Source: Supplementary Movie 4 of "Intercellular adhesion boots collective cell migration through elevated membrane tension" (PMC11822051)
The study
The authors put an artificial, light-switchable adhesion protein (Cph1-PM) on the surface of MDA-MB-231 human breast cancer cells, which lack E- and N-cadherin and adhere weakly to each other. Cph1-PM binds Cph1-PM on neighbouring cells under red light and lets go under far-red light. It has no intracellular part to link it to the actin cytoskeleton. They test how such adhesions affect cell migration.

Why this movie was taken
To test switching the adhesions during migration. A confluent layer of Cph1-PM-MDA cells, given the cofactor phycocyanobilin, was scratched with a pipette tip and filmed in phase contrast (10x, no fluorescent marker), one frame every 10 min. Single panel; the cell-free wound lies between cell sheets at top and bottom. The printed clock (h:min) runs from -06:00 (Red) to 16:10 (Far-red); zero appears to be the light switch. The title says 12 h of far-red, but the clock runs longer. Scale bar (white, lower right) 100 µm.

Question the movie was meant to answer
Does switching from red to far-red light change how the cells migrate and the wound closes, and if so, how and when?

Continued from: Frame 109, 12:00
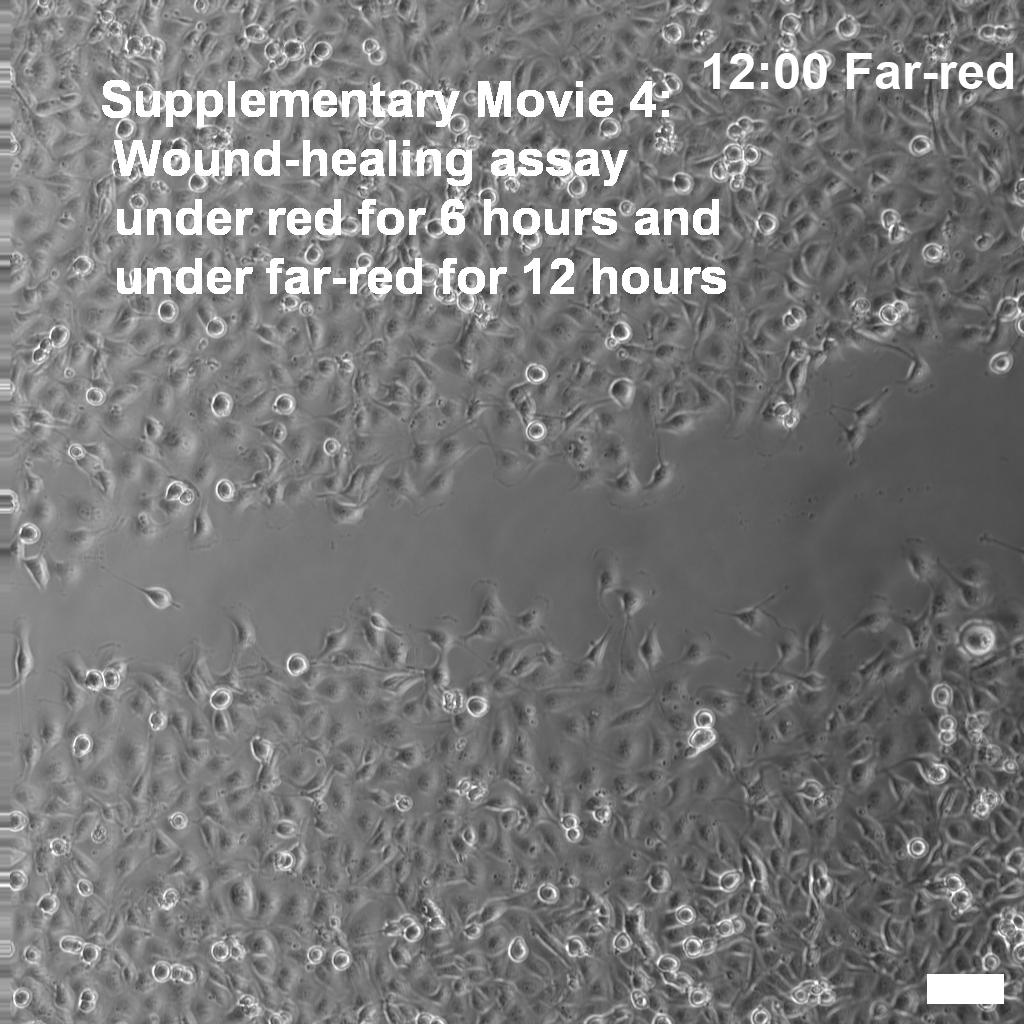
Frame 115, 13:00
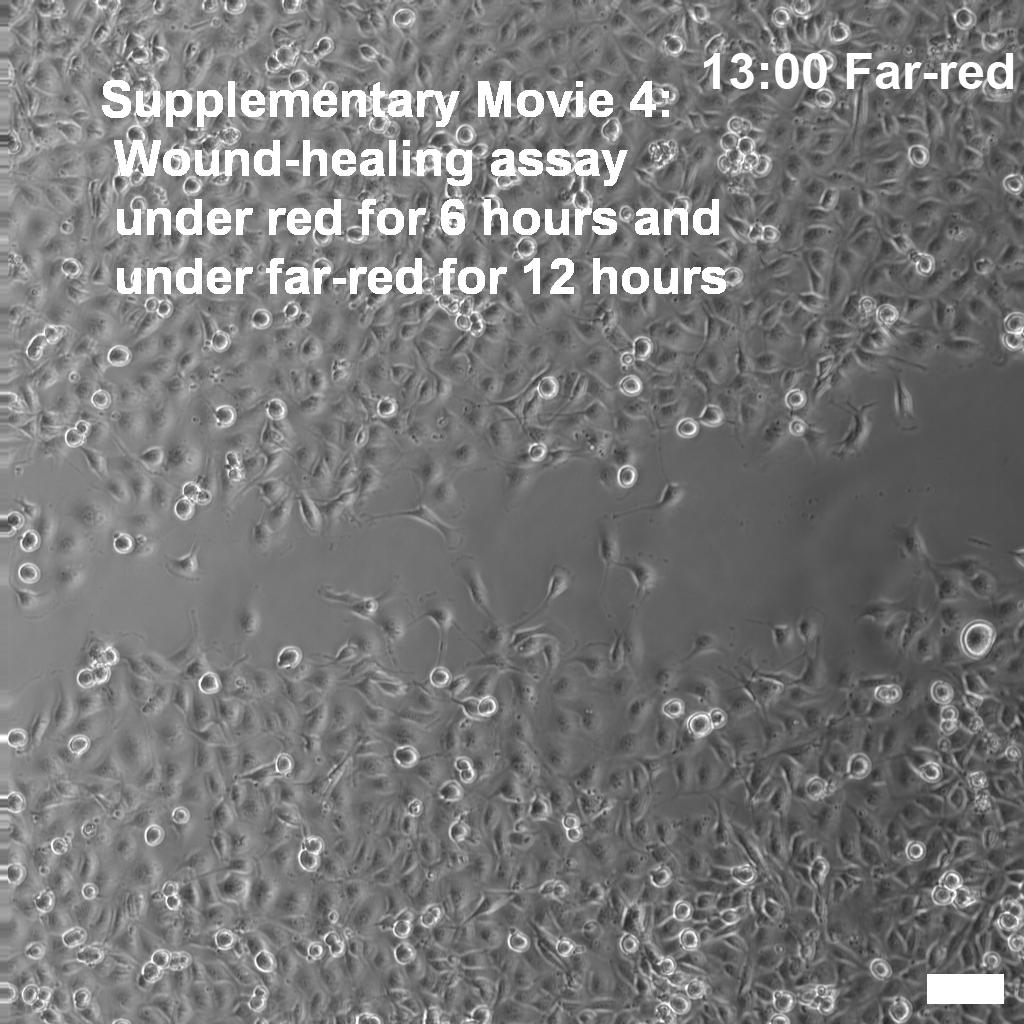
The cells keep crawling into the wound, but closure slows: the gap narrows by only about 10–50 µm this hour, roughly 20 µm on average or half the earlier pace. One more upper-edge cell pulls free. It leads on a curved tail that is still attached at 12:20; by 12:30 the tail is gone and the cell is compact, much like the sudden release at 00:00, then it re-elongates close to the margin. Small losses at this edge are now accumulating, consistent with weaker cell-cell holding after Cph1-PM release, but they come twelve hours after the switch and the main fronts remain largely continuous. The earlier upper pair still stays near its starting place, so detachment again brings no extra speed.

Many edge cells round up, probably for mitosis, locally halting protrusion, and this may explain part of the slowing. The tethered cell at the wound's left end appears to do so by 12:10, moving about 50 µm back along its tether, and a lower-edge cell rounds by 12:30 and is drawn about 60 µm back into its sheet by 13:00. Both favour elastic recoil once substrate grip is lost. The two unequal daughters of the unusually large cell stay round for over 90 minutes after it became lobed, further suggesting abnormal division. A second very large cell, just behind the lower front at the wound's wide end, has been drawing in its margins since about 11:00 and is now a bright ball.

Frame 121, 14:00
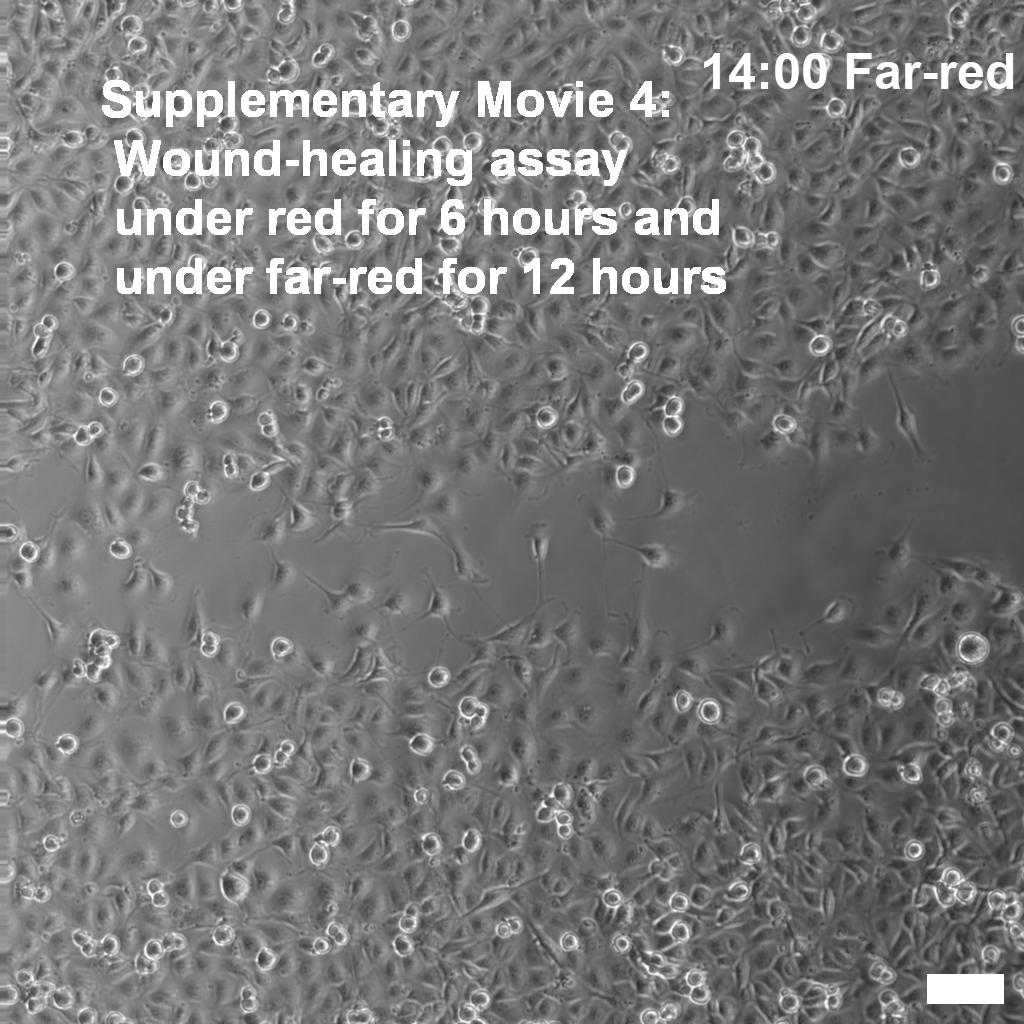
The cells now close the wound mainly through individuals reaching ahead on tails, while the continuous margins behind them gain only modestly and unevenly, by about 40 µm at most where the front is clear. One lower-front cell crawls about 60 µm (1 µm/min) on a long, straight tail that still runs back to the sheet; others nearby advance only about 30 µm. In an adjacent pair at the lower edge, one cell moves about 40 µm into the wound, drawing out a tail, while its partner retreats a similar distance into the sheet. Such divergence suits weak cell-cell holding after Cph1-PM release, but contact repulsion or independent polarity could also produce it.

A tethered upper cell extends toward two leading cells of the lower front and now appears to touch one of them, so the sheets are close to bridging. The already detached upper cells scarcely move. Very late loosening is therefore plausible, still without faster closure. Several edge cells stay rounded, continuing to limit the advance locally. The smaller daughter of the unusually large cell flattens by 13:20, while the larger daughter is still round beside the cell that recoiled into the sheet.

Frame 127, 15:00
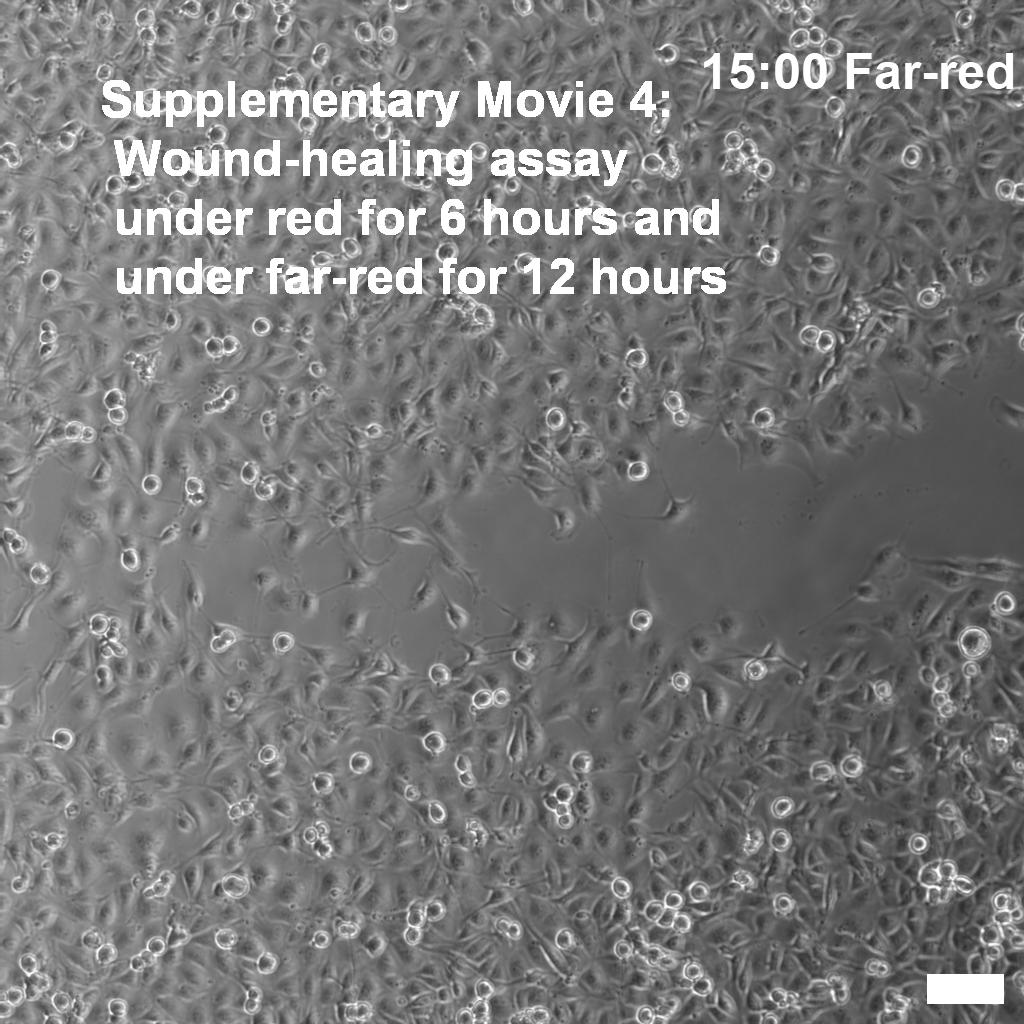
The cells keep bridging the wound, and one shows how strongly a cell that has lost its grip can be pulled by its remaining attachments. This leader crawled out of the lower front earlier. At 14:10 it still points into the wound, joined by a tail to a neighbouring leader and by a thin fibre to the sheet behind it. It rounds up by 14:20 about 30–40 µm back along the tail, then moves about 75 µm back to the lower front it came from by 15:00, with over half of that between 14:30 and 14:40. The fibre runs that way, so a tensed tether or retraction fibre probably reeled it in. It probably rounded for mitosis, but has not divided.

Elsewhere, a lower-edge cell with a tail crawls about 50 µm along the margin, meets the multipronged cell by about 14:50 and flattens against it. Cells thus still make contacts under far-red, though these need not involve Cph1-PM. Upper cells stream into mid-wound toward cells from below, while clear stretches narrow by under 20 µm, so closure is slow. The larger daughter of the abnormally divided cell finally flattens from 14:10, about three hours after that division, so both daughters have left mitosis. The second giant cell at the wound's wide end stays round.

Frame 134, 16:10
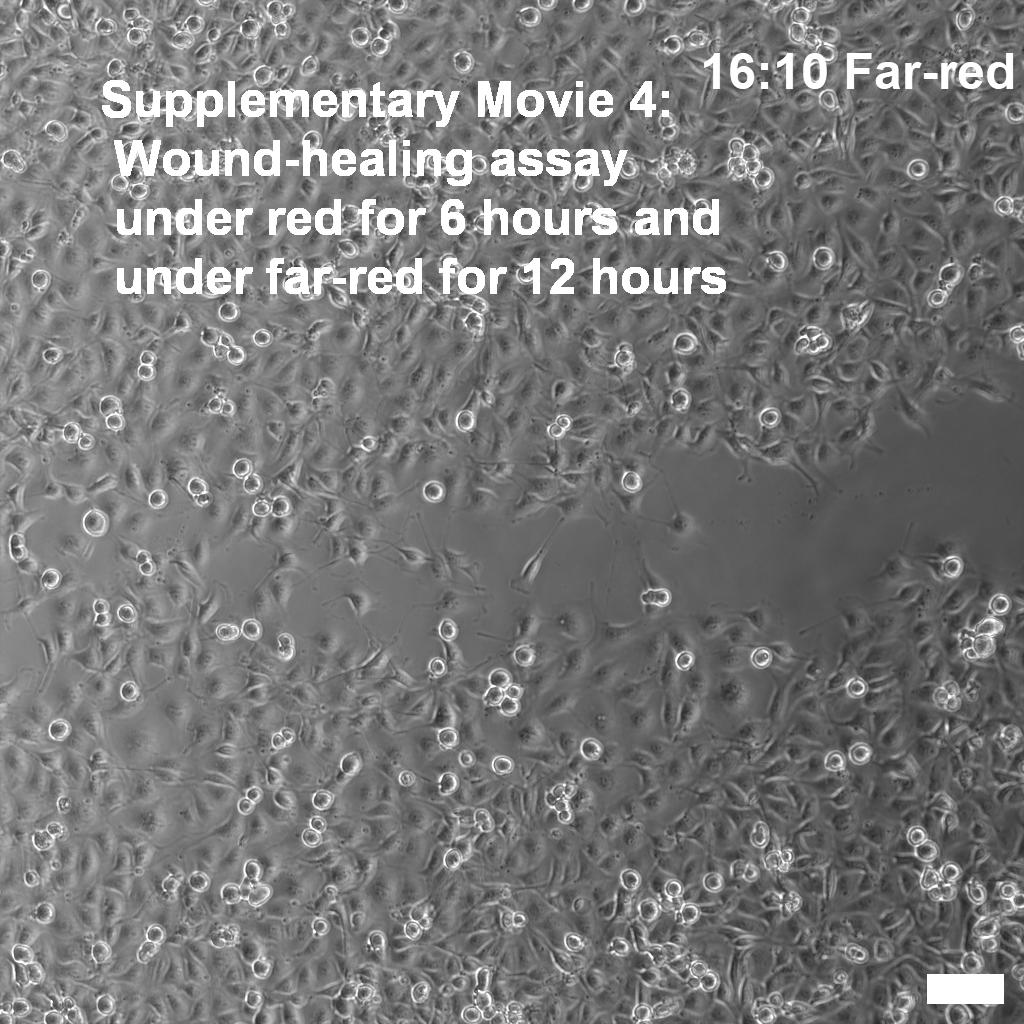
Sixteen hours after the switch, the cells still close the wound by crawling, with no late surge. Clear stretches narrow unevenly, by about 40 µm at most and often much less in 70 minutes, leaving roughly 150–190 µm open where the fronts face each other. Isolated upper cells on long tails still lead, one spindle-shaped cell by about 60 µm.

The cell reeled in to the lower front stays round until 15:50 and is two-lobed by 16:10, supporting the earlier reading of mitosis. The second giant cell, round since about 13:00, suddenly becomes a blebbed cluster at 15:20, then gathers into smoother lobes. This could be a disordered exit from a long mitosis or apoptosis after it failed. Another lower-edge cell rounds up by about 16:00, leaving the advance to its neighbours.

Overall, far-red produced no abrupt change in speed or cohesion. Closure roughly kept its pace for about twelve hours and then slowed, as leading cells met, rounded up or stayed tethered. Tail-led advance and a few late escapes suggest gradual loosening, but red-light escapes and falling edge density leave Cph1-PM's role unproven without a continuous-red control.

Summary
MDA-MB-231 cells close the scratch mainly by crawling, extending lamellipodia and presumably gripping the substrate through integrins. Cph1-PM should add cell-cell holding under red light, but phase contrast cannot show its bonds. From -06:00 to 00:00 (red), two sheets advance as mostly cohesive fronts across a gap about 1 mm wide. Two cells still escape from the lower edge, around -00:40 and at 00:00. After far-red begins, the margins neither recoil nor scatter. The fronts keep closing, and the escapees crawl at up to about 1 µm/min, stall, reverse or repolarise. From about 04:20, and more clearly by 07:10, edge cells reach ahead on thin tails. A few upper-edge cells detach at about 11:00 and 12:30. Rounding and division repeatedly pause edge cells while neighbours advance. By 16:10 cells intermingle across the narrow end of the wound, while about 150–200 µm remains open at the wide end.

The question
The movie answers the question only partly. Switching to far-red causes no visible immediate change in cohesion (00:00–00:10). The gap narrows by nearly 50 µm/h under red, by about 40 µm/h in the first two far-red hours (only 30–40 toward the right end), by 35–50 µm/h until about 12:00, then by only 10–30 µm/h. So closure slows modestly and unevenly at first and clearly only late, when fronts are meeting and many edge cells are round. Compact fronts at 00:10 become ragged, with tailed and some detached cells, by 07:10–16:10.

That fits gradual loosening, but the same study's reverse-order movie argues for caution: there, fronts are compact during six hours of far-red, become ragged with tails and detached cells only after red begins, and the lower front also slows with time. Raggedness and slowing therefore come with hours of migration in either light order. Another movie, under red throughout, keeps a compact front, but starts from a denser sheet than its far-red partner. Attributing the changes here to Cph1-PM needs density-matched red and far-red wounds, cells without Cph1-PM, and tracking of neighbour separation.

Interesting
Long tails keep nearly fixed far ends, and the elongated escapee slides back toward its anchor around 04:40–07:10. Slow rear release probably limits these cells. The anchor's nature is unsure: the far end first lay on bare substrate, but by about 04:20 the lower front had reached it, and later the tail ended on a cell there. Paxillin and membrane imaging, laser cutting of tails and calpain or ROCK inhibition would test this.

Several rounding edge cells are pulled tens of micrometres, for example about 60 µm into the lower sheet (12:30–13:00) and about 75 µm back to the lower front it had left (14:20–15:00), the latter becoming two-lobed by 16:10. Tensed retraction fibres or cell-cell tethers may reposition mitotic cells. The movement is clear; its mechanism is a guess. Membrane and histone markers with tether ablation would separate these options.

Two unusually large cells round up for a long time. One rounds by 09:40, divides unequally at 11:20, and its daughters flatten only at about 13:20 and 14:10. The other draws in from about 11:00, is a bright ball by 13:00 and becomes a blebbed cluster at 15:20. Polyploid cells with delayed mitosis would explain both, and stress from light or cofactor might add to it; I am unsure. Phospho-histone H3 and caspase staining, with no-cofactor and dark controls, would help.

